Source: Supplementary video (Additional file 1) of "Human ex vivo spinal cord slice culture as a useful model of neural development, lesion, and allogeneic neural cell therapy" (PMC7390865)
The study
The authors keep slices of human first-trimester brain stem and spinal cord (5–10.5 weeks postconception, donated after elective abortion) on porous membranes for up to 21 days, and assess their structure, cell populations and function, as well as injury and neural cell grafting.

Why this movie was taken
It is part of the functional tests of uninjured spinal cord cross-sectional slices. Slices were loaded with the calcium dye Oregon Green BAPTA-1 AM (green, brighter when calcium rises), covered with a drop of Matrigel to limit movement, and imaged at room temperature in Krebs-Ringer's solution with a two-photon microscope (40x water objective), one image every 2 s. ATP (100 µM in the methods) was applied at the 12th second of the 20-second video; playback appears to be sped up. Slices were imaged after 7 or 21 days in culture; which age is shown is not stated. Single panel; no scale bar or clock. Cell types are not identified by the dye.

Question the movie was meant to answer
How does the calcium signal in cells of the slice behave over time, without and with ATP?

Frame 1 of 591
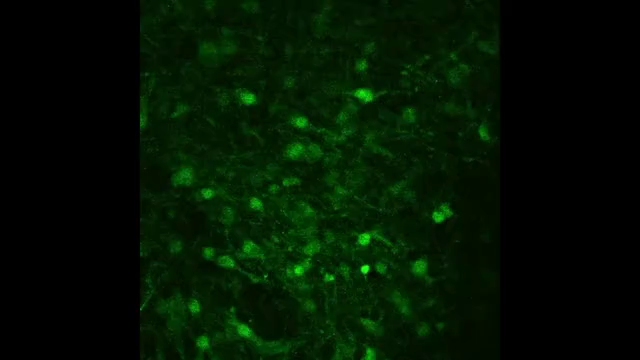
The slice is a living piece of first-trimester human spinal cord in which immature neurons, glia and progenitors probably lie mixed in a mesh of processes. The dye cannot tell these types apart. Cells keep cytosolic calcium near 100 nM by pumping it out across the plasma membrane and into the ER, so a brief opening of channels or stores gives a large signal. Spontaneous transients are common in developing neural tissue elsewhere, and the movie first tests for them here. ATP, added about 60% of the way through, then tests purinergic signalling: P2X receptors admit calcium directly, while many P2Y receptors release it from the ER through IP3.

For now the tissue is in its untreated state. Scattered cell bodies have taken up the dye and retained it, which requires esterase activity and a reasonably intact membrane. Several extend tapering processes from one or both ends, consistent with neurons or bipolar glia or progenitors, and fine processes run faintly between them. Brightness differs widely between cells, but Oregon Green BAPTA-1 is not ratiometric and already fluoresces at resting calcium, so one frame cannot separate calcium level from dye loading or depth. The brightest small, round cell could be active, heavily loaded or stressed; only its changes over time will help decide.

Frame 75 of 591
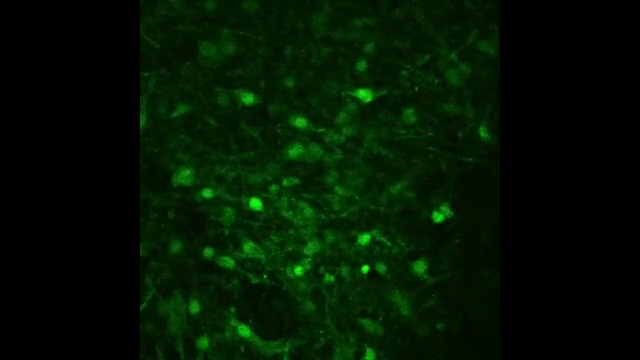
Two cells produce what are probably spontaneous calcium rises, well before ATP is added. The first is the spindle-shaped cell that borders the dark gap below the mesh: its soma brightens by about 30% near frame 45, its long curved process brightens with it, and the signal has almost decayed by the end of the interval. The second is the rounded cell left of the central mesh of processes, which held a steady, moderate signal and then, near frame 64, gained about 60% within two images and stayed high. Outlines and positions barely changed and nearby cell bodies did not brighten with either cell, so a focus shift or bulk movement is an unlikely cause.

The calcium could have entered through voltage-gated channels during firing or been released from the ER through IP3 receptors. Both occur in developing spinal cord, and at one image every 2 s the onset cannot tell a neuron from a glial cell or progenitor. The two cells fired at different times and nothing was recruited between them, which argues against a wave or synchronous network burst.

The small, very bright round cell showed no transient, which fits heavy dye loading or persistently high calcium better than repeated firing.

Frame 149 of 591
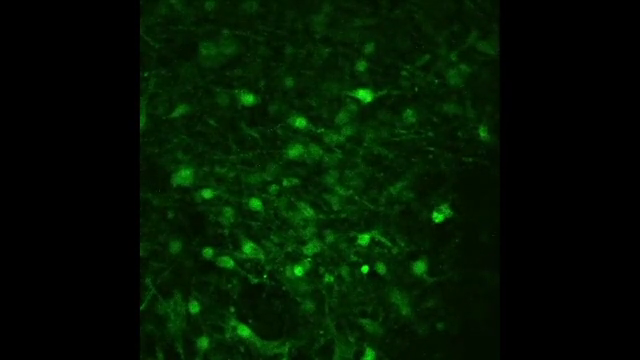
The cell left of the central mesh of processes is now clearing its calcium load, which completes a single transient and strengthens the reading of a real spontaneous signal. Its fluorescence falls gradually after the abrupt rise, most of it in the first half of the interval, then holds a little above its starting level while its shape and position stay the same. Rapid entry or release followed by slower removal would give this asymmetry. Plasma-membrane pumps and Na⁺/Ca²⁺ exchange probably export calcium while SERCA refills the ER. Room temperature slows such pumps, and this high-affinity dye can itself prolong the apparent decay.

Meanwhile the spindle-shaped cell beside the dark gap fires a second time, near frame 90: its soma gains about 20% within a few images and recovers by the middle of the interval. Two events from one cell, each cleared, suggest a cell that signals repeatedly on its own, and argue against irreversible overload or membrane rupture.

The two active cells do not share their timing and no cell between them lights up, so there is still no sign of a spreading wave or synchronous activity. The small, very bright round cell remains steady. The slice before ATP is therefore mostly quiet, with at least two cells active independently.

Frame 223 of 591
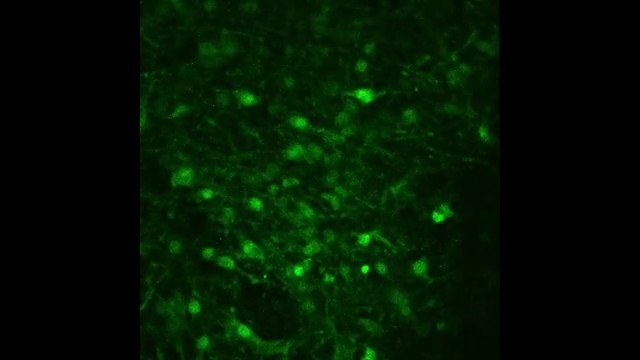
The slice stays close to its resting state: no cell body produces an abrupt calcium transient in this interval. The cell left of the central mesh that fired earlier remains at its recovered level, and the spindle-shaped cell beside the dark gap, active twice before, is silent. Spontaneous activity so far is therefore a few isolated events rather than a fast, regular rhythm, although a longer gap between events is still possible.

Two small changes stand out against this calm. A thin profile near the sparse edge, by a cell at the far border, brightens by roughly half early in the interval and then returns, which could be a local calcium rise in a process or a brief passage through the focal plane. Later, a small elongated cell within the mesh slowly begins to gain signal while its neighbours hold still.

Across the other cells, steady fluorescence suggests that calcium entry and leak are balanced by removal, and that the dye is being retained without marked loss. Quiet cell bodies are not necessarily electrically silent, because single action potentials can give signals too small or brief to catch at one image every 2 s, and room temperature may depress activity.

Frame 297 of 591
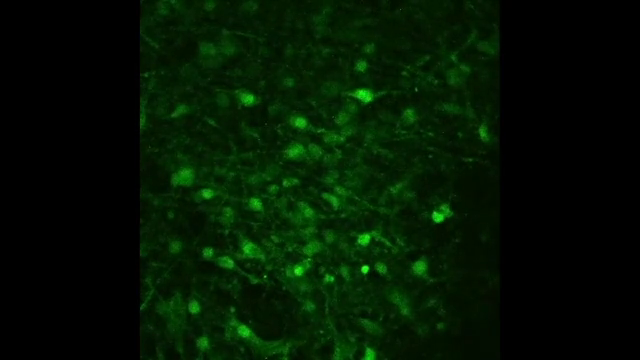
The slice remains in its resting state, still ahead of the expected ATP application, and no cell body produces an abrupt calcium transient. The cells that fired earlier, left of the central mesh and beside the dark gap, hold their recovered levels, and the small, very bright round cell is also steady.

The small, elongated cell within the mesh keeps brightening, gradually across the whole interval, and a thin process near it becomes more distinct from the middle onward. Surrounding cells do not change with it. A slow rise of calcium from leak or sustained entry is possible, but so is slow movement of this one cell through the focal plane, since its outline sharpens as it brightens and the ramp is far slower than the earlier transients.

The continued quiet suggests that spontaneous activity here is sparse and uncoordinated. Low excitability at room temperature, few functional connections in such young tissue, or events too small for this sampling could each explain it, and these frames cannot choose between them.

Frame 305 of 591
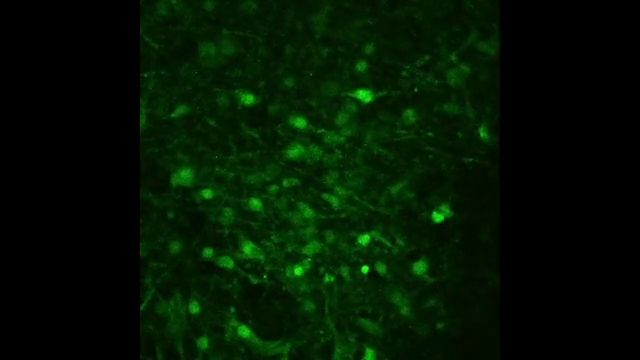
The slice stays at its pre-ATP baseline over this short interval, and no cell body shows a calcium rise beyond the flicker between successive images. The cell left of the central mesh that fired earlier holds its recovered level, and the small, very bright round cell remains steady. The elongated cell within the mesh stops gaining signal and dips slightly, so its slow ramp has not turned into a transient; slow calcium change and slow movement through the focal plane both remain possible.

So few images add little evidence about how often cells fire spontaneously. They do show that resting calcium control and dye retention are stable shortly before ATP is due, with no sign of a synchronous event or spreading wave.

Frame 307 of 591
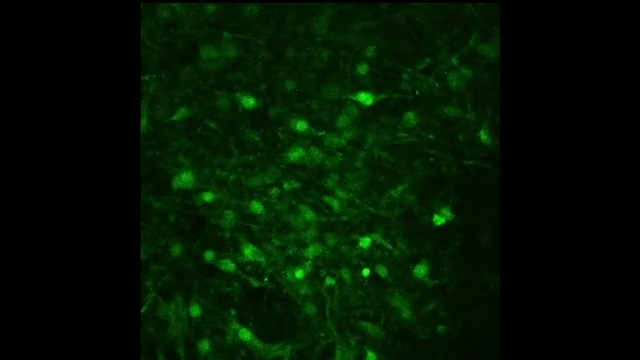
The slice is still at its pre-ATP calcium baseline, and no cell body shows a rise or fall beyond the flicker between successive images. The cell left of the central mesh that fired earlier keeps its recovered level, the small, very bright round cell is steady, and the elongated cell in the mesh stays at its previous signal.

All cells and processes shift together by less than a cell diameter, and the border of the image shifts with them. This is therefore most likely a displacement of the recording or its alignment, not contraction, swelling or migration, and cells keep their spacing and shapes. Slight changes in texture, such as the sharper cleft in the bright paired cells at the sparse edge of the mesh, probably reflect a small change in focus or image noise. Nothing here suggests that purinergic signalling has begun.

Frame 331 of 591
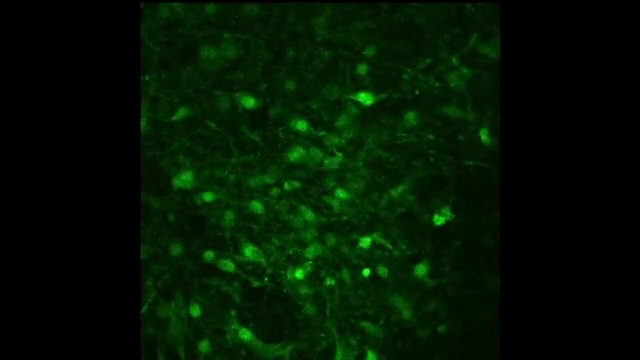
Two cells within the central mesh raise their cytosolic calcium almost together, ending the quiet baseline. Both were dim for nearly the whole interval, then brightened abruptly at its very end: one just beside the elongated mesh cell, the other a few cell diameters away, next to the paired cell bodies, its irregular outline and a short process now filled with signal. Their neighbours hold steady, including the cell that fired earlier and the small, very bright round cell, so a focus change alone is unlikely.

This comes slightly before the stated ATP time. It could be spontaneous activity in two coupled or independently active cells, or the first response to ATP if that time is approximate and the drug is already diffusing in. In the second case, cells with more P2 receptors or better access would respond first. Whether many more cells follow should help separate these; the dye alone cannot tell P2X entry from P2Y-driven ER release.

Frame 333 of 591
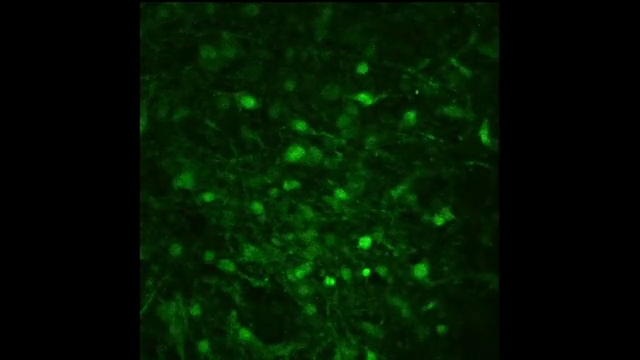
The tissue has most likely moved in depth, so a different layer of cells is now being sampled, and no shared calcium response can be claimed yet. In a single image, about a quarter of the cell bodies and processes lose signal and about as many gain it: several somata in and below the mesh fade or lose their outlines, while thin processes near the sparse edge and other cell bodies sharpen or appear. One rounded cell keeps its bright body but loses the process beside it. Balanced gains and losses scattered across the field fit a new focal plane better than purinergic signalling, which should raise calcium in many cells without hiding others. Fluid added with ATP probably pushed the soft slice, and the jump falls about 11 s into playback, close to the stated ATP time, although the addition itself is not marked.

The two cells that had just brightened part ways. The one beside the elongated mesh cell keeps nearly all its signal across the jump, which supports a real calcium rise. The irregular cell beside the paired cell bodies vanishes in that same image, far faster than calcium is cleared here, so it has probably left the plane; its rise came a few images before the jump, while its surroundings were still, and was therefore probably calcium too.

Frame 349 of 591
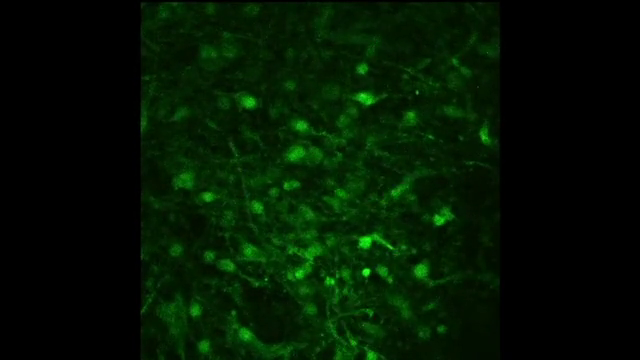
The slice is probably beginning to respond to ATP. It held nearly steady for most of this interval, then from about frame 345 a set of fine processes brightened abruptly: a branched arbor below the mesh became distinct, the bent process beside the bright rounded cell gained about half its signal within two images, a long thread on the far side of the fired cell appeared, and an irregular mesh cell with a short process began to strengthen. About a fifth of the cell bodies and processes have gained signal, and very few have lost any. That imbalance differs from the depth jump just before, when gains and losses matched, so calcium signalling now explains more than movement does.

Processes light up before most somata. Calcium entry through P2X receptors or IP3-driven release after P2Y activation would show first in thin processes, whose small volume magnifies a given influx; they may also lie nearer the diffusing ATP. The cell beside the elongated mesh cell dims gradually over the same time, as expected for clearance of its earlier transient.

The tissue is also drifting slowly back toward its earlier plane, which probably contributes to the return of some processes. Most cell bodies, including the small, very bright one, show no clear rise yet.

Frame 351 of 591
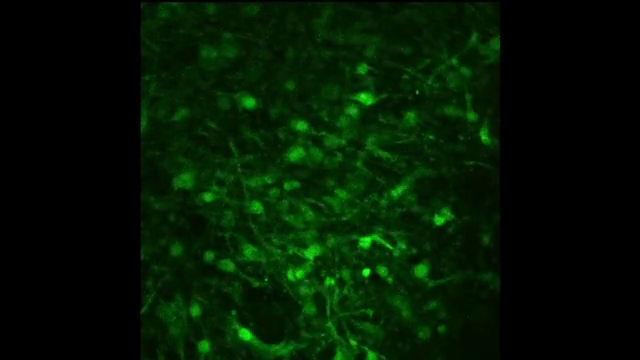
The slice is now mounting its purinergic response, most likely, as a scattered population of cells raises cytosolic calcium around the stated ATP time. Within the mesh, previously faint cell bodies and processes brighten step by step. The irregular mesh cell with a short process strengthens, as does the cell with a long curved process beside the dark gap, the same cell that fired twice on its own before ATP; its soma gains about half within two images. On the far side of the mesh, another cell body and its thin process emerge. The branched arbor persists, while the paired cells, the small, very bright round cell and the rounded cell with its process keep their outlines and positions.

About a quarter of the cells and processes gain signal in these two images and almost none lose it, with landmarks steady, so a focal shift cannot be the main cause, although the tissue is still settling in depth.

The patchy recruitment could reflect differences in P2 receptors or ATP access. P2X entry, P2Y-driven ER release and secondary signalling between cells all remain possible.

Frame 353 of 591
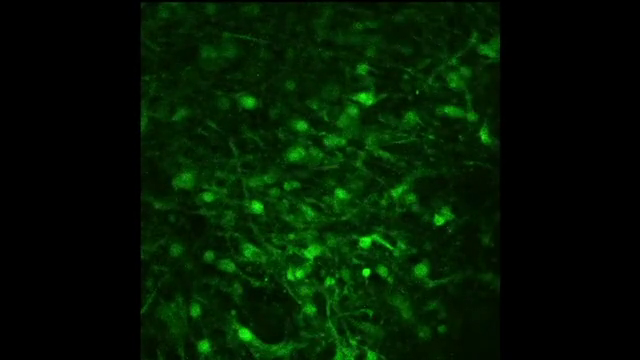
The purinergic response is spreading through the slice by recruiting more cells, as cytosolic calcium rises in separate somata one after another. A cell body in the middle of the mesh and a rounded cell on the far side, above a small cell with an upright process, brighten first. An elongated soma beside that small cell follows one image later, with another cell at the border of the field. The cell left of the mesh that fired spontaneously early in the movie also rises, by about a third. These cells keep their outlines while the bipolar cell and the small, very bright round cell between them hold nearly steady, and almost nothing in the field dims, so calcium signalling explains the gains better than a focal shift.

Responders now lie throughout the field, but neighbours differ by a few images in when they start and some cells between them stay quiet, which does not suggest a single wave passing from neighbour to neighbour. ATP diffusing into the tissue and reaching cells with different P2 receptor levels would fit better. Silent cells may lack receptors, or their dye may already be near saturation. In dissociated neonatal mouse spinal cord cultures, about 60% of both neurons and glia respond to the related nucleotide ADP (PMC2330064), so the responders here could be either.

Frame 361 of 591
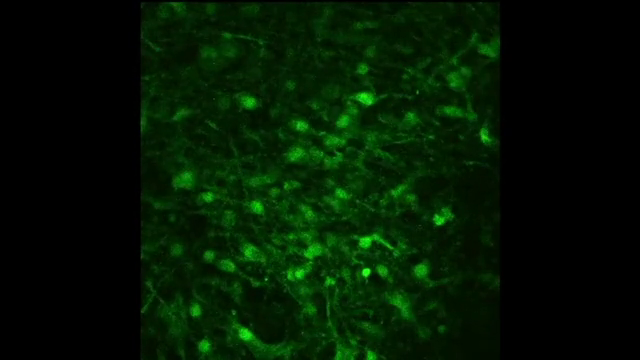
The purinergic response peaks across the slice and then starts to subside. Near frame 355, about 11.8 s into playback, roughly two thirds of the cell bodies and processes stand above their level just before the response, more than a third of them by over a quarter, and only about one in twenty is dimmer. This is the one moment when most of the sampled tissue is active together, and it comes within the stated twelfth second, so ATP is the most likely cause.

Recruitment is not simultaneous. As the field peaks, late cells join: a soma just below the bipolar cell, an irregular cell beyond the small, very bright round cell toward the sparse edge, and, last, the irregular cell beside the paired cell bodies that had brightened on its own before the depth jump. Slower diffusion of ATP to these cells, fewer P2 receptors, or secondary signalling from neighbours could delay them.

By the end of the interval about a fifth of the regions are already dimmer, including side branches of the arbor, and the overall rise has lost more than a third of its height. Calcium removal outpacing entry or release would do this. Slow drift in depth continues, but cannot easily account for so many gains with so few losses.

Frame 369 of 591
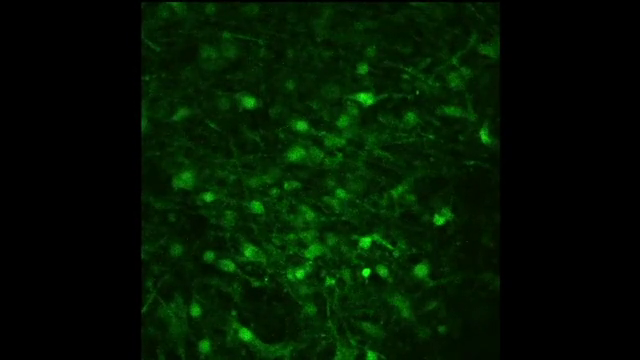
The slice is recovering from its shared calcium response. About a third of the cell bodies and processes lose signal in this short interval and none gains any clearly; by its end only about a quarter of the overall rise remains. The soma just below the bipolar cell, the irregular cell beyond the small, very bright round cell, several mesh somata and a cluster on the far side all fade gradually in place, so the response to ATP is transient rather than sustained.

With ATP presumably still in the bath, the decline could reflect P2 receptor desensitisation, breakdown of ATP by ectonucleotidases, emptying of ER stores, or calcium removal by SERCA and plasma-membrane pumps. In neonatal mouse spinal cord cultures, ADP responses likewise decay while the agonist is still present (PMC2330064). The return toward baseline shows that most responders cleared the load rather than being overwhelmed by it.

The bipolar cell and the small, very bright round cell stay nearly steady, which argues against general bleaching or dye loss. The tissue also continues to settle back toward its plane before the jump, so some fine changes are probably focal.

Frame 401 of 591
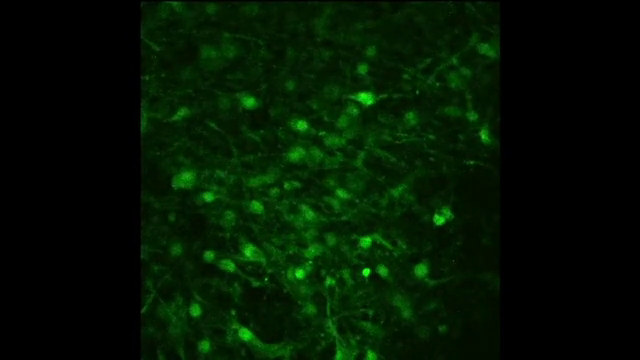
The shared response is over, and individual cells now fire again at separate times. The cell with the long curved process beside the dark gap produces a second sharp transient near frame 388, as large as its response to ATP. A few images later the elongated pair of mesh somata rises again, and thin processes do the same: a long thread near the cell that fired spontaneously early on, a strand beside the oval mesh soma, and the stalk of the branched arbor, which strengthens at the end. Each rises quickly and falls more slowly. Several of these cells and processes also took part in the main response.

Repeated release from refilled ER stores under lingering ATP, driven by P2Y receptors and IP3, would give such staggered, cell-by-cell repeats. Renewed spontaneous activity is the alternative for the cell beside the dark gap, which also fired before ATP, and secondary release of ATP by neighbours is a third possibility. There is no wavefront linking the events.

The tissue has now returned almost to the plane it held before the depth jump, and the bipolar cell brightens slowly with that return. The elongated soma on the far side of the mesh fades to its earlier level, consistent with continued calcium removal.

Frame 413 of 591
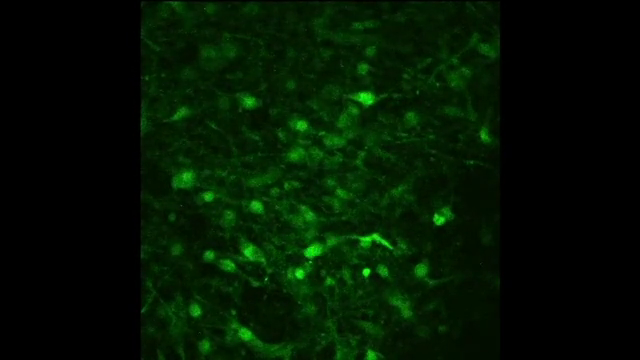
A calcium signal probably travels along one cell's long process and into its soma. A bent process passing the round soma near the small, very bright round cell brightens abruptly near frame 410. About two images later its extension across the mesh becomes visible and the oval soma at its far end brightens strongly, several cell diameters away. The round soma beside the bend does not brighten, so the process probably belongs to the oval cell and only passes it. The bend also brightened about three frames ahead of the soma during the main ATP response, so this is the same compartment leading again.

Regenerative ER release through IP3 or ryanodine receptors could carry such a wave, perhaps triggered by ATP acting on the process. Neuronal firing with delayed calcium build-up in the larger soma, or two cells in contact, is also possible.

Elsewhere, the cell left of the mesh that fired early in the movie rises again by about a fifth just before this, and a cell at the far border fires a few images earlier still. The branched arbor's stalk fades from its own recent rise. Timing differs from cell to cell, so these repeats look like independent oscillators rather than a second shared response.

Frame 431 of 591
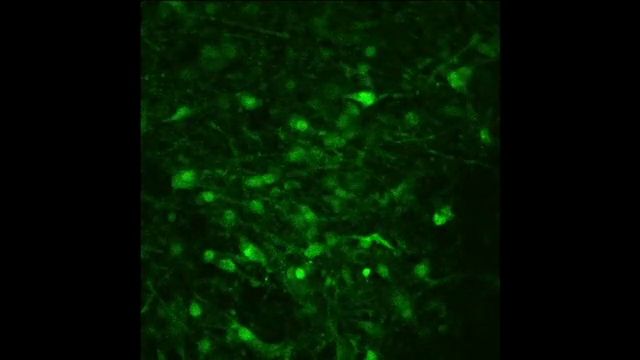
The oval cell is now clearing calcium after its signal reached the soma, so this was a transient rather than sustained overload. Its soma and the stretch of process beside it fade gradually, while the distant bent segment stays brighter for longer. Slower local extrusion, continued entry or release, or more dye in focus could explain that difference. Midway, a thin process on the opposite side of the soma brightens and largely fades within a few images. It did the same in the interval before last, when the oval soma was quiet, so it probably belongs to another cell and does not show the signal passing through.

As this cell recovers, an elongated pair of mesh somata brightens in steps, its third rise since ATP, and a rounded cell on the far side, above the small cell with the upright process, rises abruptly at the end. The very bright round cell shows no rise and the bipolar cell changes little, favouring calcium rises over movement. Such scattered, repeated activity after the shared response could be continued purinergic signalling or spontaneous events, and it is not a synchronous network response.

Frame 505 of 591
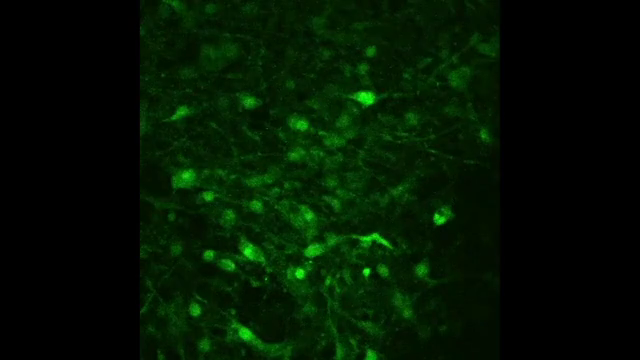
The oval cell fires again through its long process, its third transient counting the response to ATP. Its soma and the bent distal segment fade for most of the interval; then the bend brightens near frame 497, the connecting stretch follows, and the soma is still rising at the end. The bend has led on all three occasions, this time by several images, so the signal probably starts in the distal process and moves toward the soma. Refilling of ER stores followed by another IP3-driven release under lingering ATP could produce it, as could repeated firing or spontaneous activity.

Other cells repeat at their own pace. The cell beside the dark gap fires twice, near frames 438 and 497. The cell left of the mesh that fired spontaneously early on rises by nearly half near 457, together with a cell at the far border, and the elongated mesh pair fires near 485. The irregular cell beside the paired cell bodies gives a smaller rise. The rounded cell on the far side declines gradually after its abrupt rise, as expected for calcium clearance.

The thin process on the opposite side of the oval soma flashes once more while that soma stays low, so it keeps its own rhythm. Activity is oscillatory in single cells, without a second shared response.

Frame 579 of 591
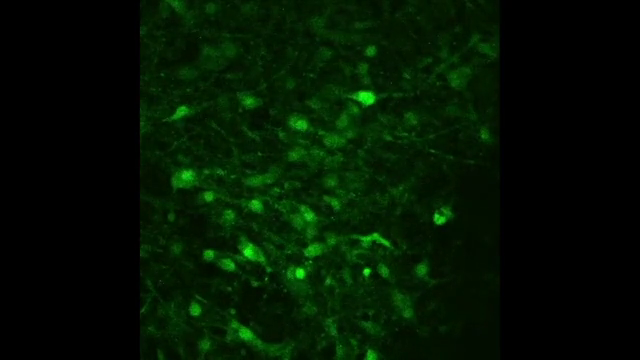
The oval cell completes its rise and clears it, repeating the earlier pattern. Its soma peaks a few images into the interval and then fades with the adjoining process, settling somewhat above its previous resting level, while the distant bent segment dims only modestly. Seeing this again makes a brief focal change a less likely cause and suggests a lasting difference between compartments, probably slower extrusion, continued entry or more dye in focus in the bend.

Other cells continue to fire one by one. The small elongated cell further into the mesh rises by about two thirds early on, then declines slowly; its quick rise and slow fall resemble the other single-cell transients more than its slow ramp before ATP. A cell at the far border fires near frame 530, the elongated mesh pair and the cell beside the small elongated one near 545, the cell left of the mesh near 548, and the cell beside the dark gap, now weakly, near 557. Repeated ER release and refilling under residual ATP would produce such oscillations, as would spontaneous activity.

The small, very bright round cell dims slowly while the bipolar cell holds or brightens slightly. Opposite slow trends like these point to gradual drift in depth rather than calcium.

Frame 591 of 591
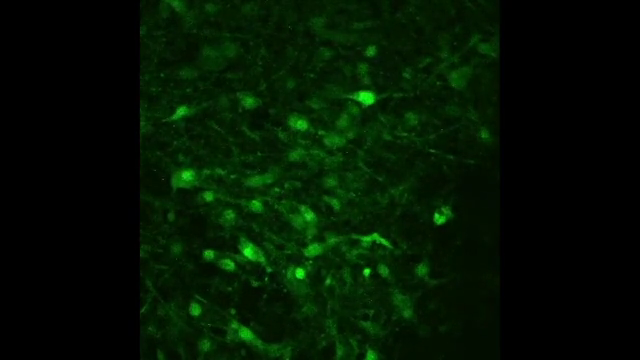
The slice ends the recording close to its resting calcium state, with no new transient in any cell body. The oval cell's soma holds the level it reached after its last transient and the bent segment stays bright, so this compartment still carries the stronger signal.

The stretch of process joining them becomes slightly more continuous, which further supports one cell owning both parts. A fine thread also appears farther up in the mesh, while the soma does not brighten, so a slight change in depth explains this at least as well as a local calcium rise.

Across the movie, cells retained dye and recovered from transients, showing working calcium clearance. Before ATP a few cells fired singly. Around the stated ATP time most sampled cells and processes brightened together and then recovered, and afterwards many fired repeatedly at separate times, several-fold more often than before. The shared rise is best explained by purinergic signalling; the later repeats probably are too, but without a washed or vehicle control they cannot be cleanly separated from spontaneous activity.

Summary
Cells in this human spinal cord slice keep cytosolic calcium low by pumping it out and into the ER, so brief entry or release lights up the dye. For about the first 11 s of playback most cells rested. Two fired independently: a spindle-shaped cell beside a dark gap near 1.5 and 3 s, and a rounded cell left of the mesh near 2.1 s. Each recovered, showing working calcium clearance.

The image shifted slightly at about 10.2 s. Two mesh cells brightened near 11 s, and the tissue then jumped in depth, probably as fluid was added. From about 11.5 s fine processes, then somata, brightened throughout the field, peaking near 11.8 s and falling most of the way back by 12.3 s. About two thirds of the sampled cells and processes rose and very few fell, so this is a shared, transient response, most likely to ATP.

Afterwards many of the same cells fired again and again at separate times, including the rounded cell and the cell beside the dark gap. The oval cell responded near 11.7 s and again near 13.8 and 16.8 s, with its bent distal process leading each time. P2X entry, P2Y-driven ER release and neuronal firing could not be separated. Playback is accelerated, so real durations are uncertain; if every distinct image is 2 s apart, the shared response rose in roughly 16 s.

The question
The movie largely answers it. Without ATP, calcium is mostly stable, with sparse single-cell transients (frames 1–331; clear events near 45, 64 and 90, and two cells at 328–331). In the twelfth second (frames 331–360) a shared rise begins at about frame 345, peaks at 355 and has mostly decayed by 369. From 376 onward individual cells oscillate without synchrony, several-fold more often than before ATP.

Limits remain. The addition is unmarked, depth changed at 332 and drifted back by about 385 and slowly onward, and there is no vehicle control. The depth jump gave equal gains and losses, whereas the response gave almost only gains, so movement is not the main cause, though mechanical stimulation by added fluid is not excluded. The dye does not identify the responders.

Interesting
The bent process led the oval soma in all three of its transients (347 before 350, 411 before 413, 497 before 506) and stayed bright longer. A signal starting in the distal process and travelling inward would explain this; two cells in contact is the alternative. I am fairly sure of the order, less of the cause. Faster volumetric imaging with store depletion or tetrodotoxin would test it.

Repeated transients after one shared response suggest IP3-driven release and refilling under lingering ATP. In mouse spinal slices, slow transients lasting about 20 s are glial and fast ones of about 4 s neuronal (PMC8547100). The slow decays here would fit glia or progenitors if each image is 2 s, but room temperature and the dye also slow them. Confidence is low to moderate; P2 antagonists, thapsigargin and later cell-type staining would help.

The small, very bright round cell never produced a large transient. It rose only about a tenth with ATP and then dimmed by over a quarter to the end, while the bipolar cell brightened, so depth drift probably explains the trend. Its brightest part is close to the display ceiling, which could hide a rise; its calcium may be chronically high, or the cell heavily loaded or stressed. Lifetime or ratiometric calcium imaging plus a viability marker would distinguish these.

